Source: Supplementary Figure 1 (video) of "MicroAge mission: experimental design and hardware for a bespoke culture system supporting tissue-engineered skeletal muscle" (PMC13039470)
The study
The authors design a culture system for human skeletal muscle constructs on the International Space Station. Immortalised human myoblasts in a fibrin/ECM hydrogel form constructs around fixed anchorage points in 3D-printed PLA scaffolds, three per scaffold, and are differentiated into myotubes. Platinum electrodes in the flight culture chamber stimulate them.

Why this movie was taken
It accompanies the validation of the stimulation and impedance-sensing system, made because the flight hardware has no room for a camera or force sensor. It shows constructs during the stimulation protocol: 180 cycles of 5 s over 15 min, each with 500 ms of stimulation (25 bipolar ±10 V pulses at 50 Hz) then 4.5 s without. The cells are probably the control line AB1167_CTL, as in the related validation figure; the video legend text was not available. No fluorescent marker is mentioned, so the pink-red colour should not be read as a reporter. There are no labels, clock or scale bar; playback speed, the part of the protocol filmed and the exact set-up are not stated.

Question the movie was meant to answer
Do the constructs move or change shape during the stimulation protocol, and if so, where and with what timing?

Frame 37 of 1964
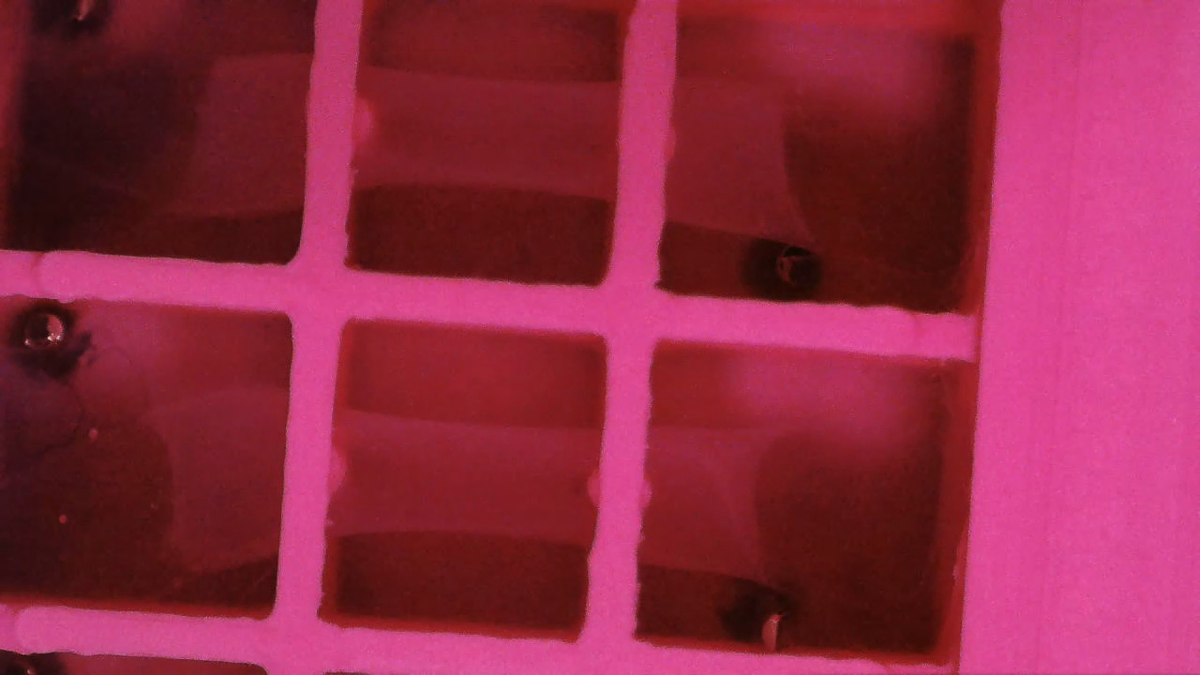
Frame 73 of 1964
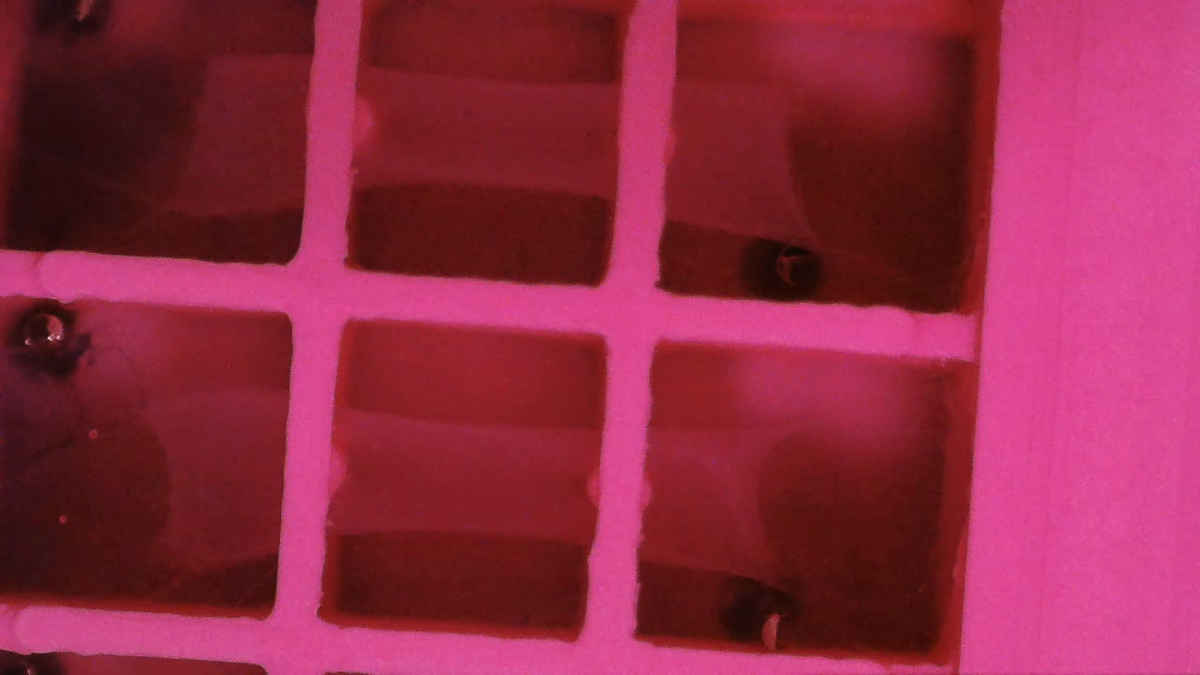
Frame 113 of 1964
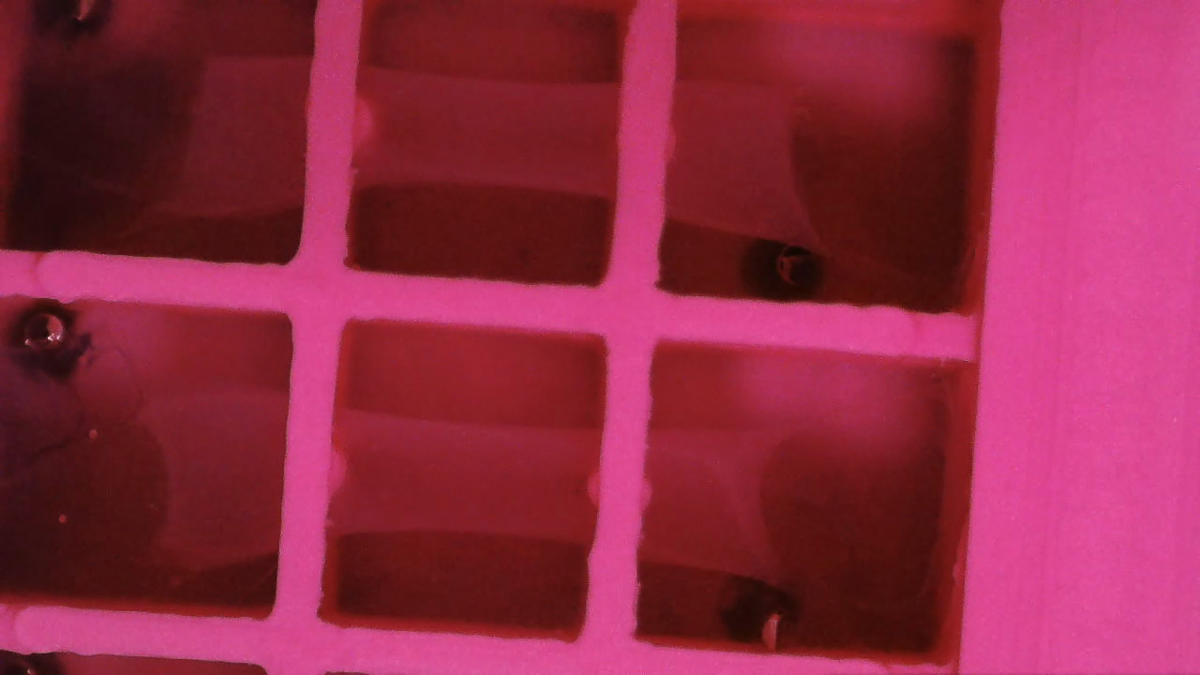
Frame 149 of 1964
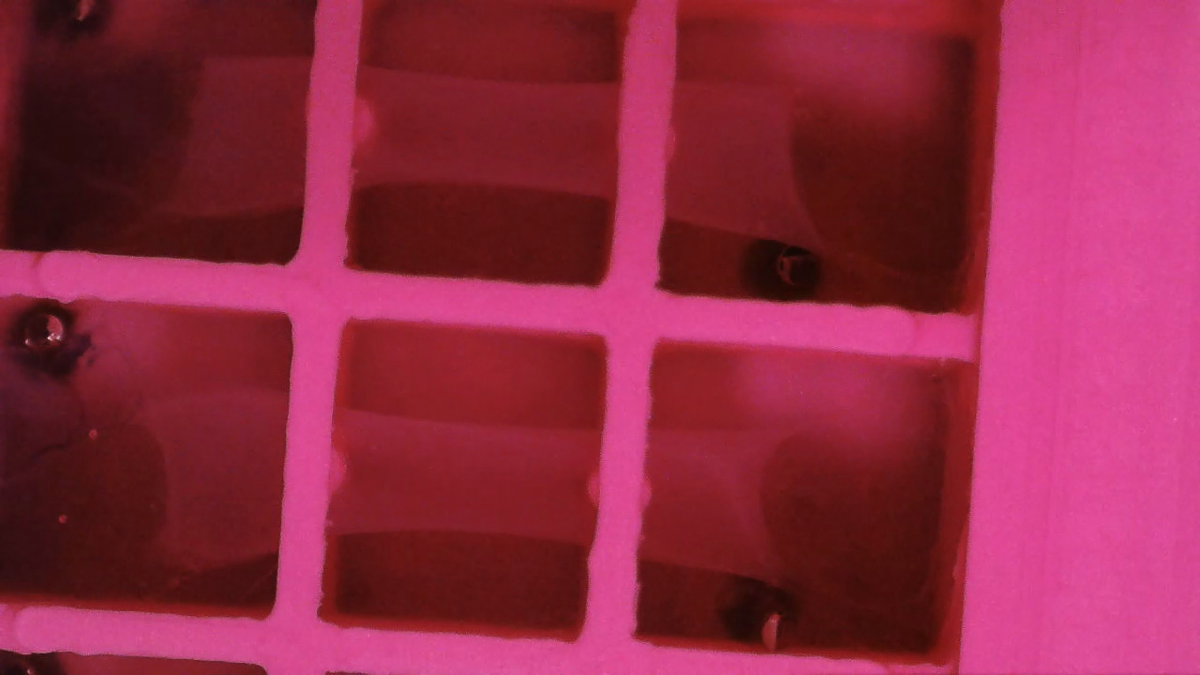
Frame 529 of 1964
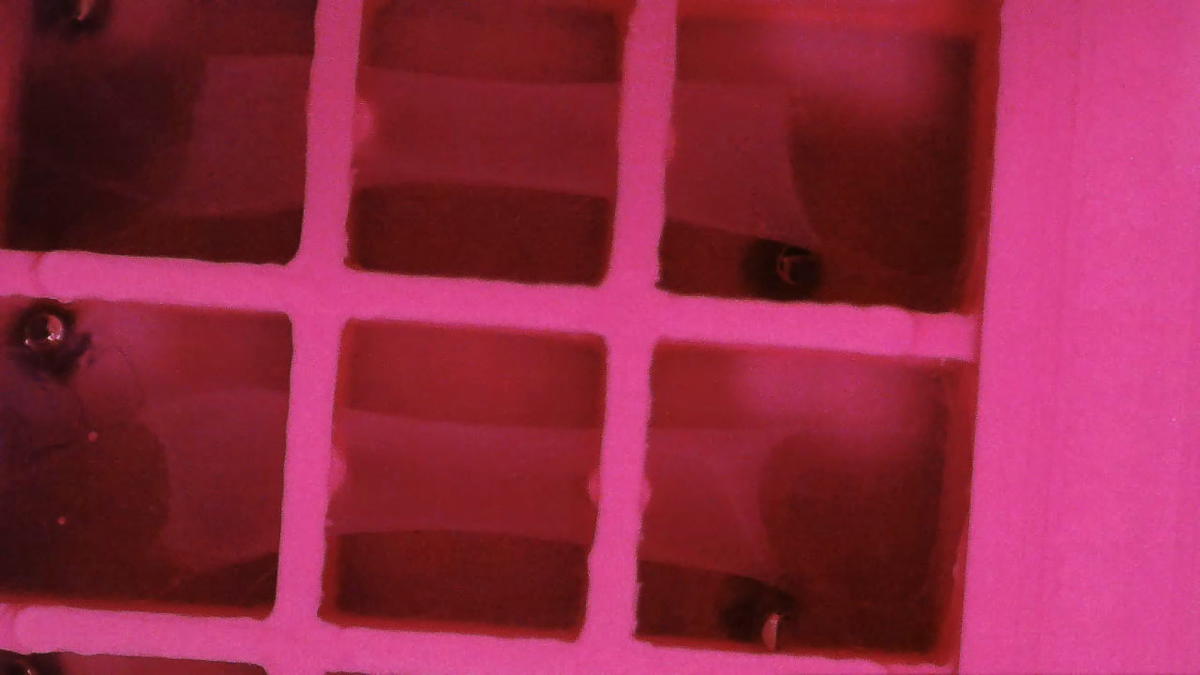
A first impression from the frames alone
The bulge of the anchored middle may be an optical readout of axial tension. The upper middle segment widens by about 3% in each pull, although its anchors do not move. The notes explain this by volume conservation, but a segment of fixed length need not widen for that reason. The segment is waisted, with concave long edges. In thin contractile sheets, concave edges are set by the balance of edge tension and inward surface tension, so a rise in axial tension should straighten the edges and widen the waist. On this reading the fall in bulge from about 3.3% to 2.5% would hint at a modest loss of force that the unchanged contracted length of the flaps conceals. This is inference; flattening in depth or inflow of tissue from the flaps could look the same.

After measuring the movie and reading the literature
Anchored muscle middle widens; tension cause not supported
In all 13 stimulated contractions of two lab-grown human muscle sheets the anchored middle widened by about 1-2%, but the widening runs right up to the anchors and the shortening ends widened more, which suits ordinary sideways swelling better than edges pulled straight by tension.

First, what could not be tested: tissue thickness and force were not recorded, and there is no control film. The cause of the bulge is therefore inferred.

What is seen is solid. Human muscle sheets held at two posts (Fig. 5A) contract 13 times at a 148.7-frame period. The anchored middle widens in 13 of 13 pulls in both constructs, by 2.0-2.4% in the upper and 0.8-1.1% in the lower, while the scaffold edges used as controls stay within 0.11 px and injected shifts are recovered. The first reader's 3.3% falling to 2.5% is really 2.4% falling to about 2.1%, a decline clear only in the upper construct.

The proposed cause was that rising axial tension straightens the concave edges. With edges held at the bars, widening should peak at mid-waist and fade at the bars. In the upper construct a uniform profile beats that shape in 13 of 13 pulls, in the lower in 10 of 13; the centre widens more than the right end in only 2 and 1 of 13. Some evidence goes the other way: the upper centre exceeds the left end in 11 of 13, the waist fills slightly in 10 of 13, and its sag falls by 0.4 and 0.2 px. So tension may supply a minor share, at most about a quarter.

The end flaps, which visibly shorten, widen by a larger percentage than the middle in all 13 pulls for each of three flaps measured. That fits sideways swelling of tissue that keeps its volume. It is not decisive: thin strands tether the flap corners to the walls, so the flaps are not tension-free. Slight inward texture movement beside the left posts suits inflow but is weak and not shown on the right. Bulging of fixed-end muscle is established in whole muscle (PMC4974924).

Nor is hidden force loss shown. Flap stroke falls 24-29% as the resting edge creeps inward; the bulge falls 13%. Neither is calibrated.

One feature is left. The middle's width recovers before the flap tips in both constructs, 4-8 frames on average at half-decay, in 11-13 of 13 pulls, the mean sign surviving changes of threshold and baseline. Recoil, strand drag or uneven stimulation could explain it.

The text passages, legend and Figs 1, 2, 3, 5 and 8 of the source report none of these measurements.

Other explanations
1. EDGE STRAIGHTENING BY AXIAL TENSION as main cause: 0.12. For: upper concavity falls, waist filling positive in 10/13. Against: it supplies at most about 0.6 of 2.5 px; pinned profile loses 13/13 (upper) and 10/13 (lower); widest near the right bar, not mid-waist; lower construct has no clear sag change. Caveat: tissue passes the bars, so edges are not ideally pinned.
2. FLATTENING IN DEPTH at fixed volume as sole cause: 0.15; untestable without a side view.
3. Bulge decline as hidden FORCE LOSS: 0.1, judged separately. The 13% fall is clear in one of two constructs; flap stroke falls twice as much through resting creep. No force record.
4. ARTEFACT (drift, zoom, light): under 0.03 by scaffold controls. A brightness disturbance at frames about 570-870 was left out of the averages; the per-pull counts of a check include it.
(Remaining few percent: mixtures or other causes.)

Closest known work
Nearest: PMC4974924 (opened in part): human tibialis anterior in isometric contraction stays isovolumetric and bulges centrally, mainly in thickness, increasing with contraction intensity. Same: fixed-end muscle bulges. Differs: pennate muscle with tendon in vivo. Left as new: only the size, profile and timing of the bulge in a post-anchored engineered sheet.
PMC4195266 (opened): fascicles expand sideways as they shorten, less than symmetric volume conservation predicts.
PMC8391736 (opened): concave cell edges obey R = line tension / surface tension, the law behind the reader's idea. R is a ratio, so an edge need not straighten if both tensions rise (inference).
PMC9911700 (opened): optogenetic fibroblast microtissues with measured stress, quasi-1D; no waist width as force readout in the passages read.
PMC9502572 (not opened): contractility from pin deflection, the usual optical method.

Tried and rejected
Withdrawn from my first draft: that the flaps are free and so decide the matter; strands tether their corners to the walls. Linear edge fit for large flap shifts, replaced by a nonlinear tracker tested by injection. One script ran out of memory (redone in 8). Scaffold edge scafU2 untrackable. Lower left flap width was not measured. Axial texture flow near its null error. Brightness as thickness and area bookkeeping too rough. Searches found no paper using waist width of anchored engineered muscle as a force readout; titles and abstracts only.

